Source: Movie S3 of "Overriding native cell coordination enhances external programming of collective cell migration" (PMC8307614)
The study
The authors grow square, roughly 2 × 2 mm monolayers of primary mouse keratinocytes (skin cells) on fibronectin-coated plastic, set the strength of cell-cell adhesion through the calcium level of the medium, and apply a direct-current electric field in a bioreactor as an external migration cue (electrotaxis).

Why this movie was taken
It is a live-dead assay on a monolayer cultured and stimulated in medium-calcium medium (0.3 mM) at 2 V/cm. Grey is phase contrast; red is ethidium homodimer-1 (EthD-1), a dye that marks cells with damaged membranes. A single panel shows the whole tissue. The field lies along the horizontal axis; by the paper's convention it points to the right, though this is not restated for this movie. In the companion movies a red circle marks stimulation on; the red circle beside the clock here presumably means the same and is not tissue signal. 1 min per frame; the printed clock runs from 0 to 121 min. Scale bar probably 500 µm (value given for the matching figure).

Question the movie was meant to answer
Does electrical stimulation affect cell membrane integrity and the shape or position of the tissue, and if so, where and when?

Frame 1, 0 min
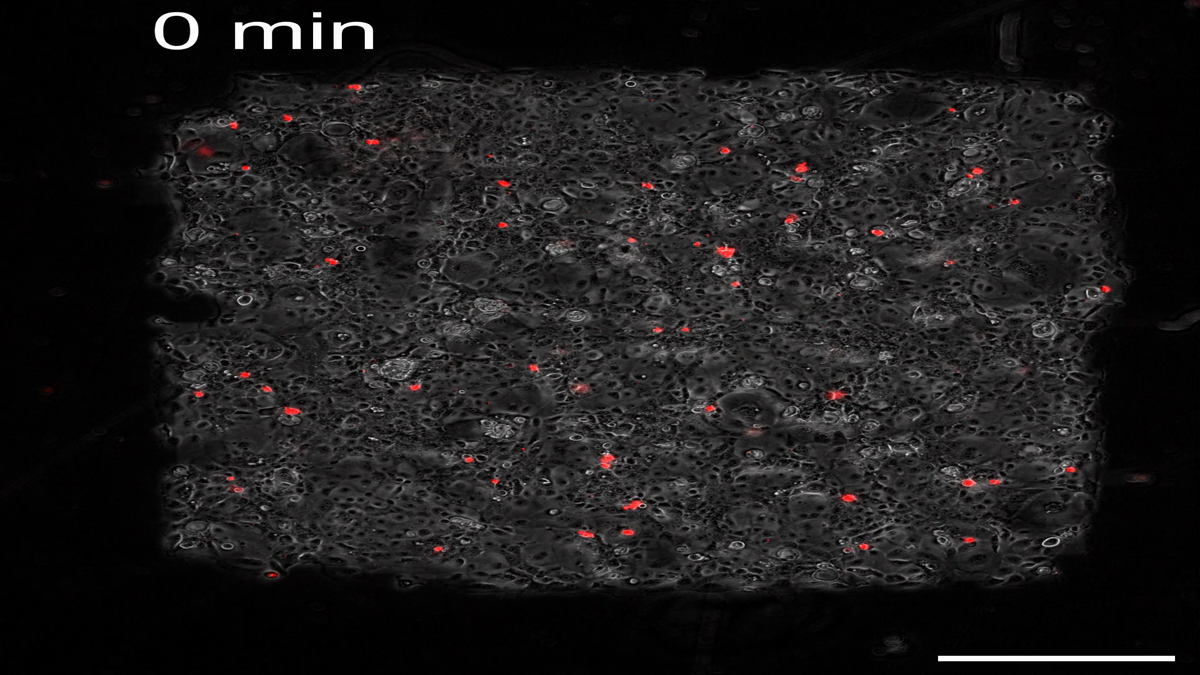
Primary mouse keratinocytes form a confluent epithelial sheet here, gripping fibronectin through integrins and each other through cadherin junctions. Cadherins need extracellular calcium to bind, so 0.3 mM should give intermediate-to-strong cohesion. In other work, keratinocytes in a direct-current field polarise and crawl toward the cathode; in a cohesive sheet, each cell's steering is resisted by its neighbours, so the field can load junctions as well as drive migration. The experiment asks whether that conflict, or the current itself, harms cells. EthD-1 is kept out by intact membranes and fluoresces on binding nucleic acids, so it reports cells whose membranes have already failed.

At 0 min the stimulation marker is absent, so this is probably the unstimulated baseline. The tissue still holds its seeded square, with nearly straight margins apart from a small notch on one side, and no edge has clearly advanced. Small, tightly packed cells surround broad, flat ones, probably more differentiated, while bright rounded cells and clusters seem to sit on top. A few dozen EthD-1-positive spots are scattered through the interior with no obvious bias toward either field-facing edge, which fits ordinary culture turnover or handling damage. Nearly all the cells exclude the dye, so later localised labelling should stand out.

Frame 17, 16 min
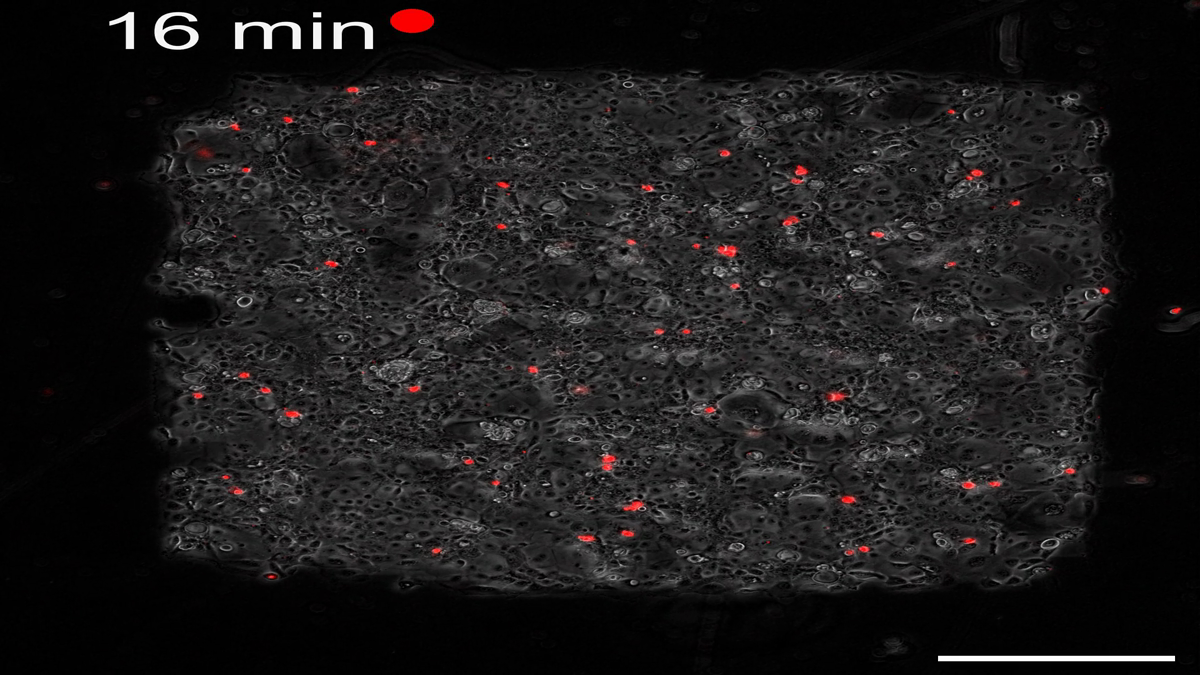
The leading-edge keratinocytes respond first, and with their membranes intact: they pull in their thin lamellae. The field came on at 10 min, so the tissue has had about 6 min of current. From about 12-14 min, the flat, spread fringe along the upper and central front thins and withdraws, by 5-10 µm in most places and up to about 20 µm locally, while the cell bodies behind it stay put. Loss of protrusion within minutes fits a signalling or matrix-grip response at the edge facing the field, before any pull from the interior, which has not yet moved detectably. In other work, cells redistribute charged membrane proteins and bias PI3K and Rac signalling before rebuilding protrusions; whether that happens here is unseen.

Almost every EthD-1-positive cell was already labelled at the start and has hardly moved, and no cluster of dead cells appears at either field-facing edge. That argues against immediate electroporation, as expected: 2 V/cm drops only a few millivolts across a 20 µm cell, far below what ruptures a membrane.

The one lasting new EthD-1 spot lies outside the tissue and arrived before stimulation, so it is probably a dead cell or debris that caught there. Other labelled spots flash over the sheet for single minutes, as drifting particles would.

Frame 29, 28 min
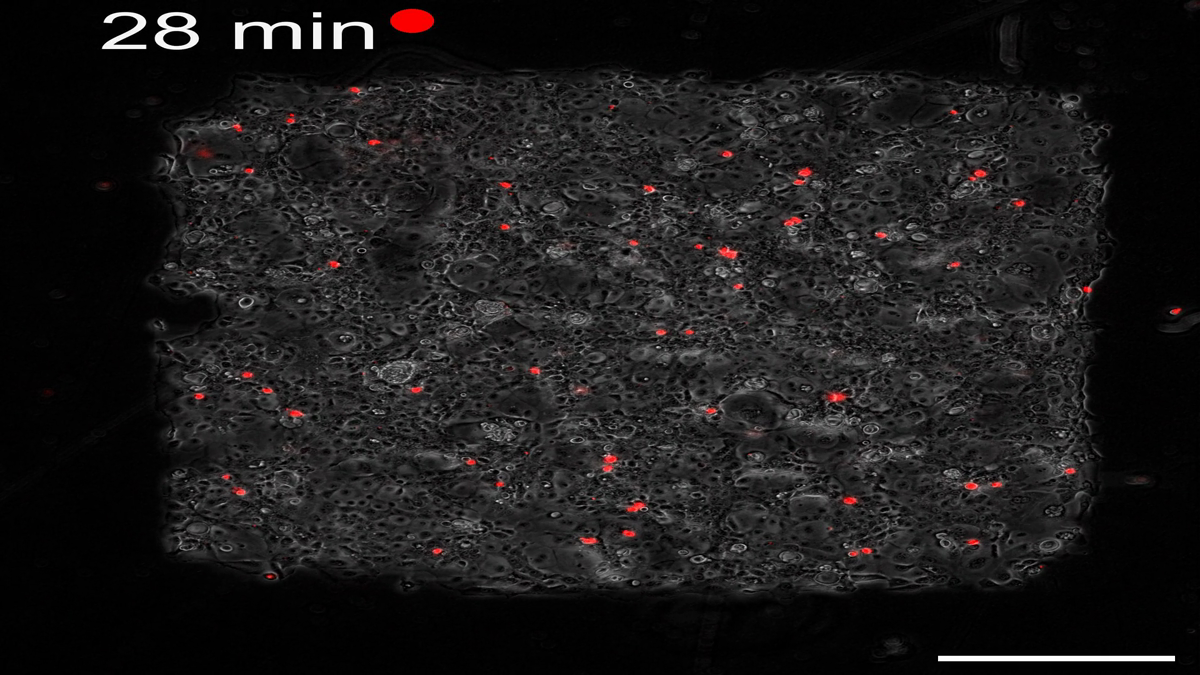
The keratinocytes now answer the field as a tissue, but interior and front move against each other. From about 20 min, roughly 10 min after the field came on, dead EthD-1-positive cells across the sheet begin to drift toward the presumed cathode side, reaching about 4-7 µm by now, while those outside the tissue stay put. The living cells around them are therefore probably migrating as a collective. The leading edge does the opposite. Having lost its thin lamellae, it now pulls in whole cells: from about 23-24 min an EthD-1-labelled cell and its rounded neighbour are drawn back some 35-40 µm, although another labelled cell lower on that edge barely moves.

Such fast inward movement suggests that edge cells have lost matrix grip and are being drawn back through their cadherin junctions. Actomyosin tension could help, but it is not required for front retraction in general: a companion 0.3 mM monolayer treated with blebbistatin also retracts at its front, and farther than its untreated partner.

No clear wave of new EthD-1 labelling accompanies this; the labelled edge cell was already dead. Retraction starts before any detectable membrane failure, so mass cell death is unlikely to be its cause.

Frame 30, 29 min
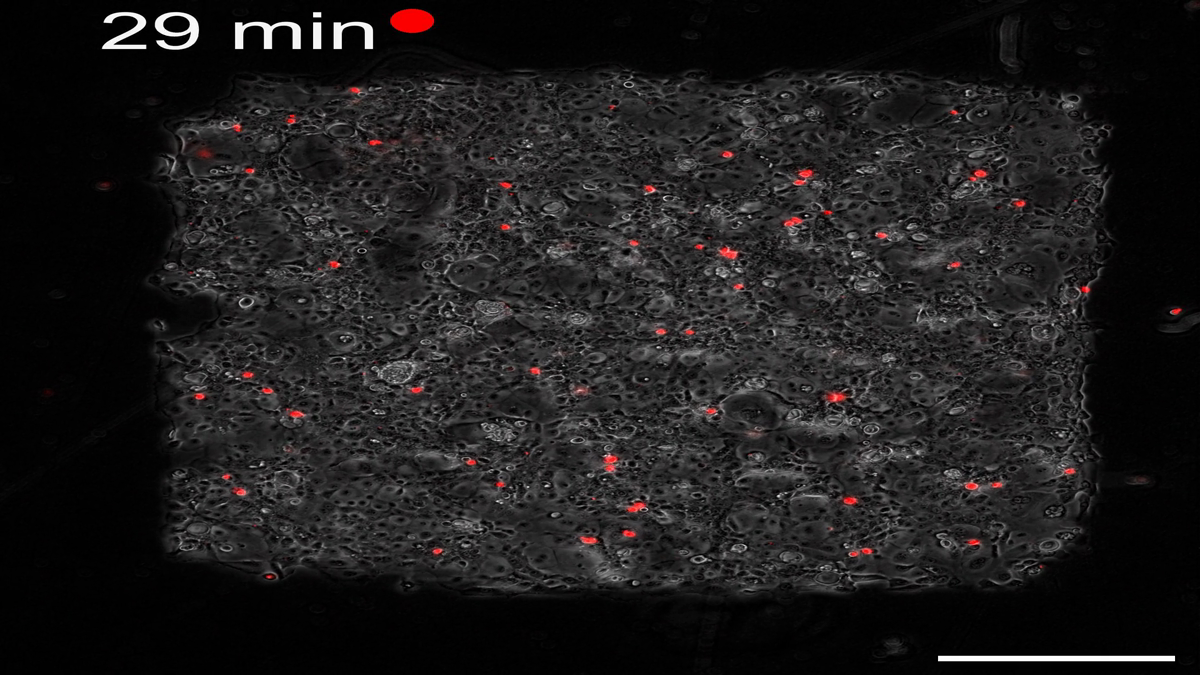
The keratinocytes change little in this minute, and no membrane failure can be claimed. A compact EthD-1 spot appears at full brightness in the interior, beside an older pair of dead cells, where none was visible a minute earlier. No cell beneath it rounds up or changes its outline. Fully labelled spots have already flashed over this sheet for a single minute, for example at 12, 13 and 17 min, so a dead cell or particle drifting past is the more likely reading than a sudden rupture.

The leading edge keeps drawing inward: its already dead, labelled cell is carried back about another 5 µm, with no new labelling around it. The interior advances by only about 1 µm. Retraction therefore continues to run ahead of any detectable membrane failure at the margin. The whole phase image brightens slightly at this frame, so brighter cell borders here do not report rounding.

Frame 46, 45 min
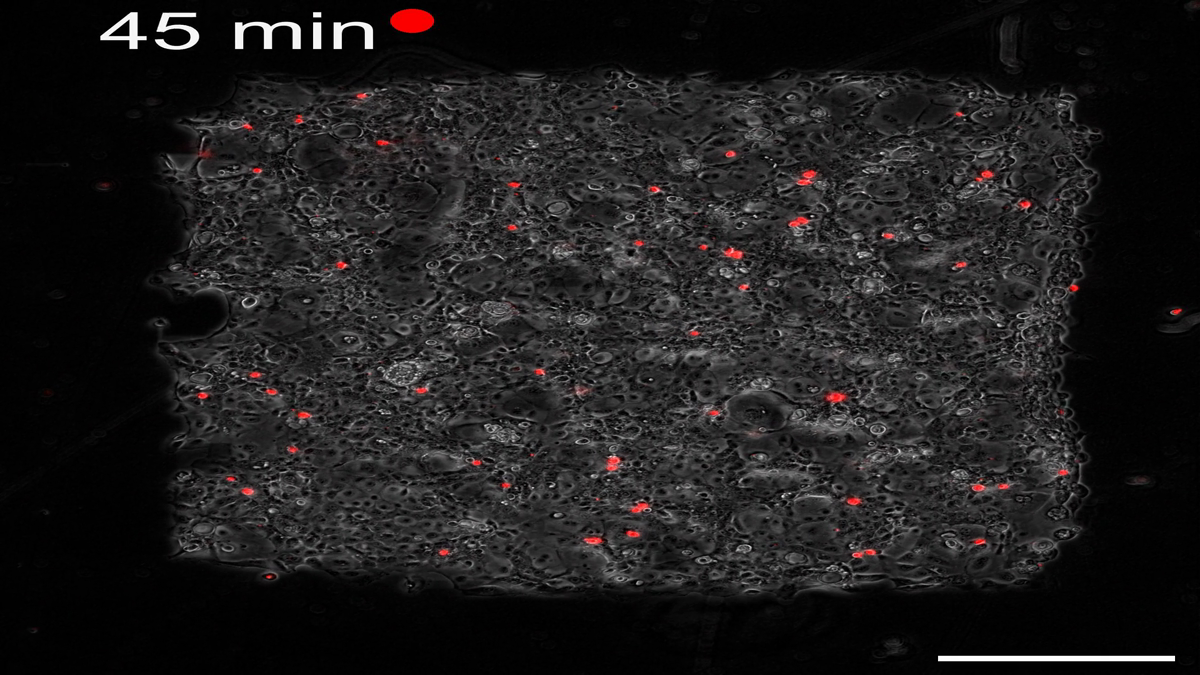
The keratinocyte sheet is now squeezing itself at the leading side. Dead cells riding in much of the interior advance about 10-15 µm toward the presumed cathode, while the EthD-1-labelled edge cell is carried steadily back another 25 µm. The labelled cell lower on that margin holds until about 40 min, then also moves inward, so retraction is spreading along the front. Phase-bright, rounded cells crowd behind the margin, consistent with edge cells losing their grip while followers keep migrating and cadherin junctions transmit the strain.

At the rear, the notch deepens into a rounded gap and the upper rear corner starts to peel away, retreating about 40 µm and leaving behind a dead cell that stays put. Some trailing cells probably remain anchored while neighbours leave.

Membranes still mostly hold: one faint interior spot near the rear brightens gradually from about 35 min and rides with the tissue, as a dying cell would, and a tiny speck at the front appears too late to judge. The 29 min spot was gone a minute later, so it was almost certainly a drifting dead cell or particle.

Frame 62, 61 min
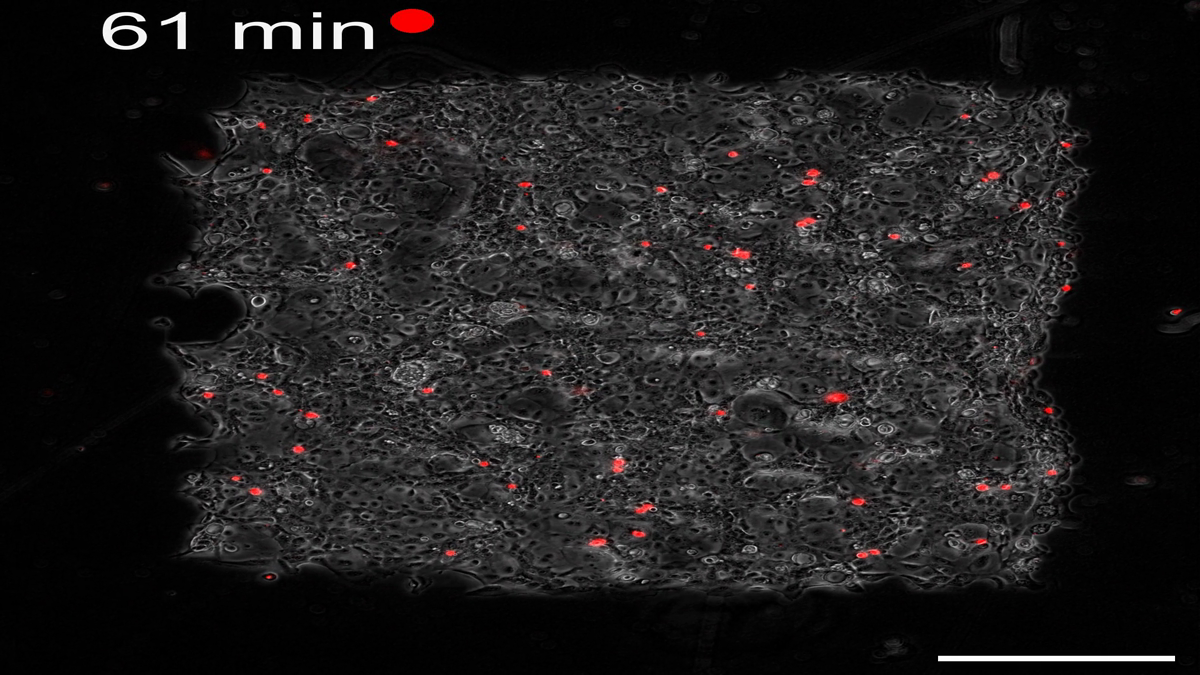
Membrane failure is now beginning at the retracting leading edge. The tiny speck seen there at 45 min brightens by about 50 min and persists, so it probably marks a real death. From about 58 min, several more EthD-1 spots appear along the same margin, with faint ones where the front has caved inward. The latest need to persist to be certain, but no comparable cluster forms in the interior or at the rear.

This order, retraction first and labelling later, fits edge keratinocytes losing grip, crowding and then rupturing under strain. Field-induced injury that weakens adhesion before membranes leak remains possible.

Strain still builds: dead cells riding near the rear move about 11-30 µm toward the presumed cathode, mid-tissue ones slightly less and those near the front least, while labelled edge cells are carried back about 15-25 µm. The rear margin becomes scalloped, and the gap at its upper corner widens by roughly another 50 µm past the dead cell that stays put, probably because some trailing cells remain anchored as neighbours leave.

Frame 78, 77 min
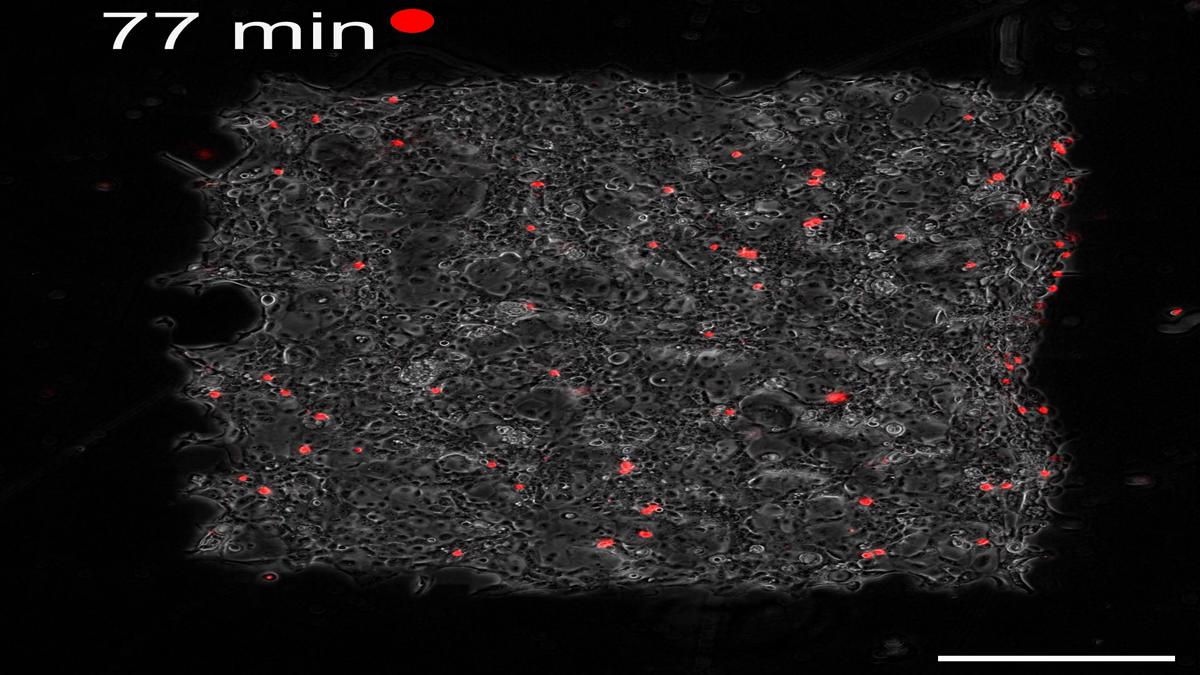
Membrane failure is now spreading along the retracting leading edge. The faint EthD-1 signals where the front had caved inward brighten by about 69-72 min and persist, confirming real membrane failure, and further labelled cells join above and below until roughly a dozen or more new ones line the margin. Behind this narrow strip, most keratinocytes still exclude the dye. The rear margin shows no such rim under the same current, which argues against general toxicity, though a polarity-dependent injury remains possible.

The sheet also keeps compressing toward the front. Dead cells riding near the rear advance about 12-25 µm, those close to the front at most about 12 µm, while labelled edge cells are drawn back another 4-28 µm. Followers therefore probably still migrate into a front that has lost grip, with cadherin junctions transmitting the load.

At the rear, the central gap deepens by about 20-25 µm and the upper corner gap widens, leaving thin anchored strands. A few faint EthD-1 signals appear where the sheet pulls on these strands. They must persist to count as deaths, but pulling away may damage single cells there, far fewer than at the front.

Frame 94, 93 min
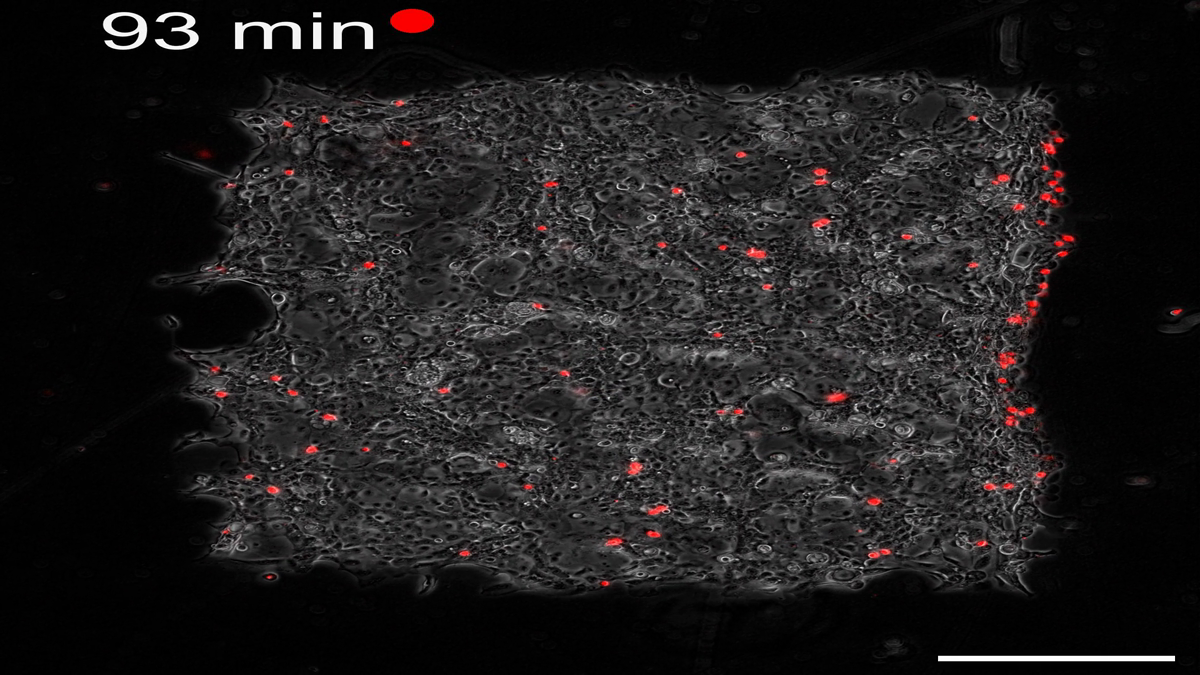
The leading edge is now a nearly continuous rim of damaged keratinocytes. Labelled cells along its upper and central parts rise to about 25. Faint signals where the front caved inward had become bright clusters by about 85-88 min, and later frames add neighbours. Failure in adjacent cells fits load passing to survivors as each one loses grip, although leaked contents or a shared polarity-dependent injury could also explain it. The lower front is still sparsely labelled, so the damage is uneven even along one margin.

Retraction continues, carrying labelled edge cells back about 5-27 µm. Meanwhile, dead cells riding in the rear and middle advance roughly 10-30 µm, while those just behind the front move little, and one that had been advancing is now carried backward by about 12 µm. The living interior still drives forward, but the retracting zone is reaching deeper into the tissue.

At the rear, the sheet pulls farther off its anchored strands and the central gap deepens by about 25 µm. The faint signals at the strand bases brighten, persist and move with the sheet, so they probably mark a few real deaths. They remain isolated, which leaves current alone a poor explanation for the dense front rim.

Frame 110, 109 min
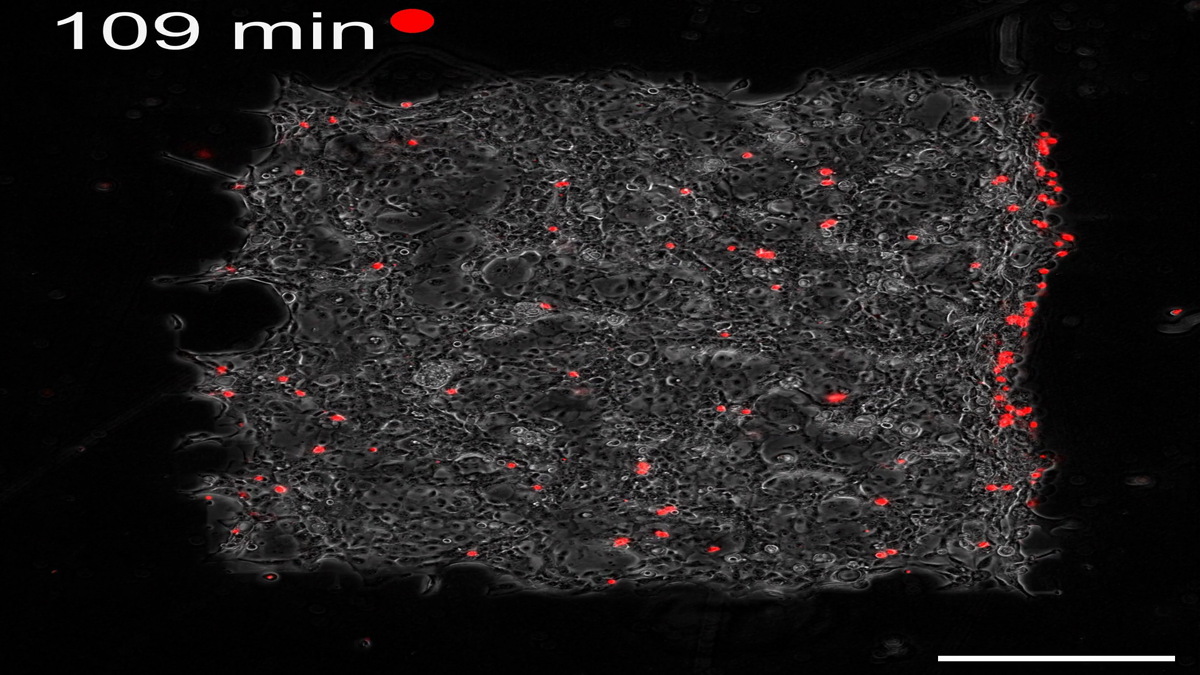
The damaged rim at the leading edge is thickening more than lengthening. Along the caved-in central front, scattered EthD-1-labelled keratinocytes merge into near-continuous clusters by about 104 min, and a few weaker signals extend toward the lower front. Cells only a few diameters behind still mostly exclude the dye, so damage remains confined to the margin.

Retraction is slowing. Most labelled cells on the upper and central front are drawn back only about 0-10 µm, and those on the lower front about 8-13 µm; only the uppermost stretch of margin still recedes by 15-20 µm. Dying cells may have lost contractility, or followers pressing from behind may now balance the inward pull. Dead cells riding near the rear still advance 15-35 µm and mid-tissue ones 10-25 µm, while those near the front hardly move or drift slightly backward, so the living interior keeps compressing forward.

The rear gap deepens by roughly 30 µm and the upper rear corner pulls away. The few labelled cells at the strand bases persist and one or two join them. A few isolated spots also appear elsewhere at the rear and in the lower interior; since labelled debris briefly drifts past outside the tissue, some may be settled debris.

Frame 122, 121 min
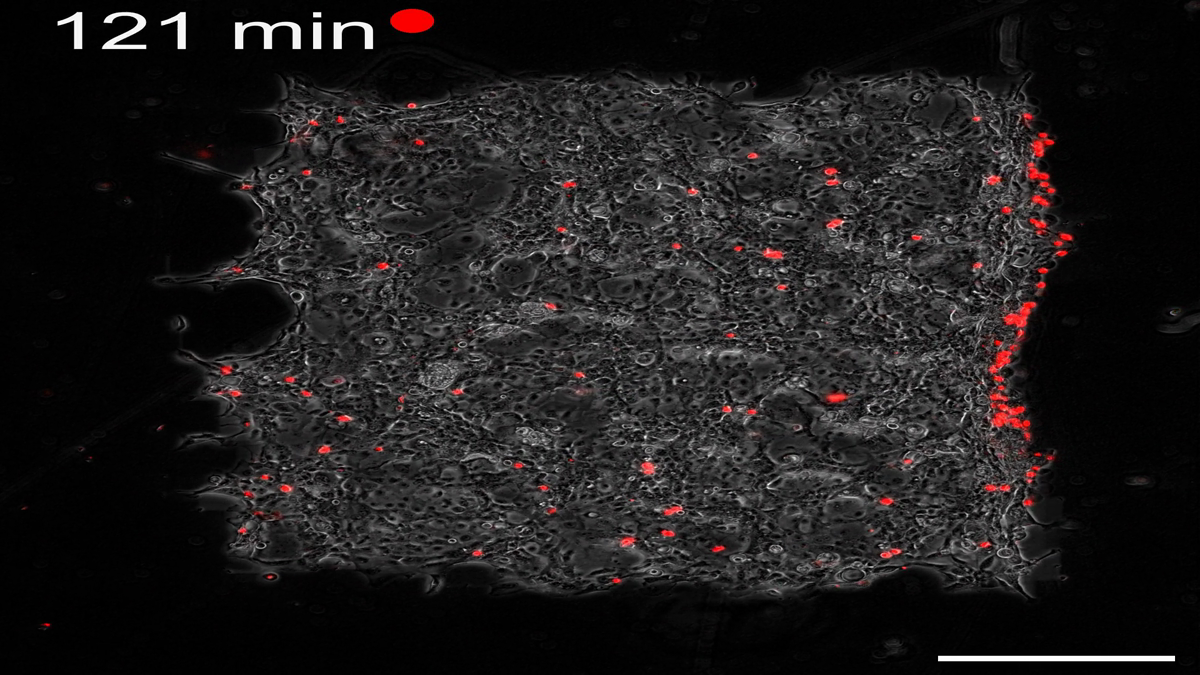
The leading edge keeps losing keratinocytes, but mostly by filling in its existing rim rather than opening a new zone of death. Labelled cells in the caved-in front now form an almost unbroken column. A faint cell near the upper front corner turns clearly EthD-1-positive, and small signals gather toward the lower front.

Edge retraction stays slow: labelled cells on the upper front move back only about 0-13 µm, those in the central clusters 2-9 µm and those on the lower front 7-11 µm. Some dead cells just behind the front are also carried back, by up to 14 µm. Farther back, dead cells riding in the rear and middle still advance roughly 10-20 µm, so the living sheet remains motile and keeps pressing into a nearly stalled, damaged front. The rear gaps widen accordingly, and labelled cells at the rear strands remain few.

After about 110 min of current, most cells still exclude the dye, and the rear and the margins parallel to the field lack a comparable rim. Damage is therefore tied to the presumed cathode-facing front. Local mechanical failure where migration meets a collapsing edge would explain that, but so would polarity-dependent injury, and this movie alone cannot separate them.

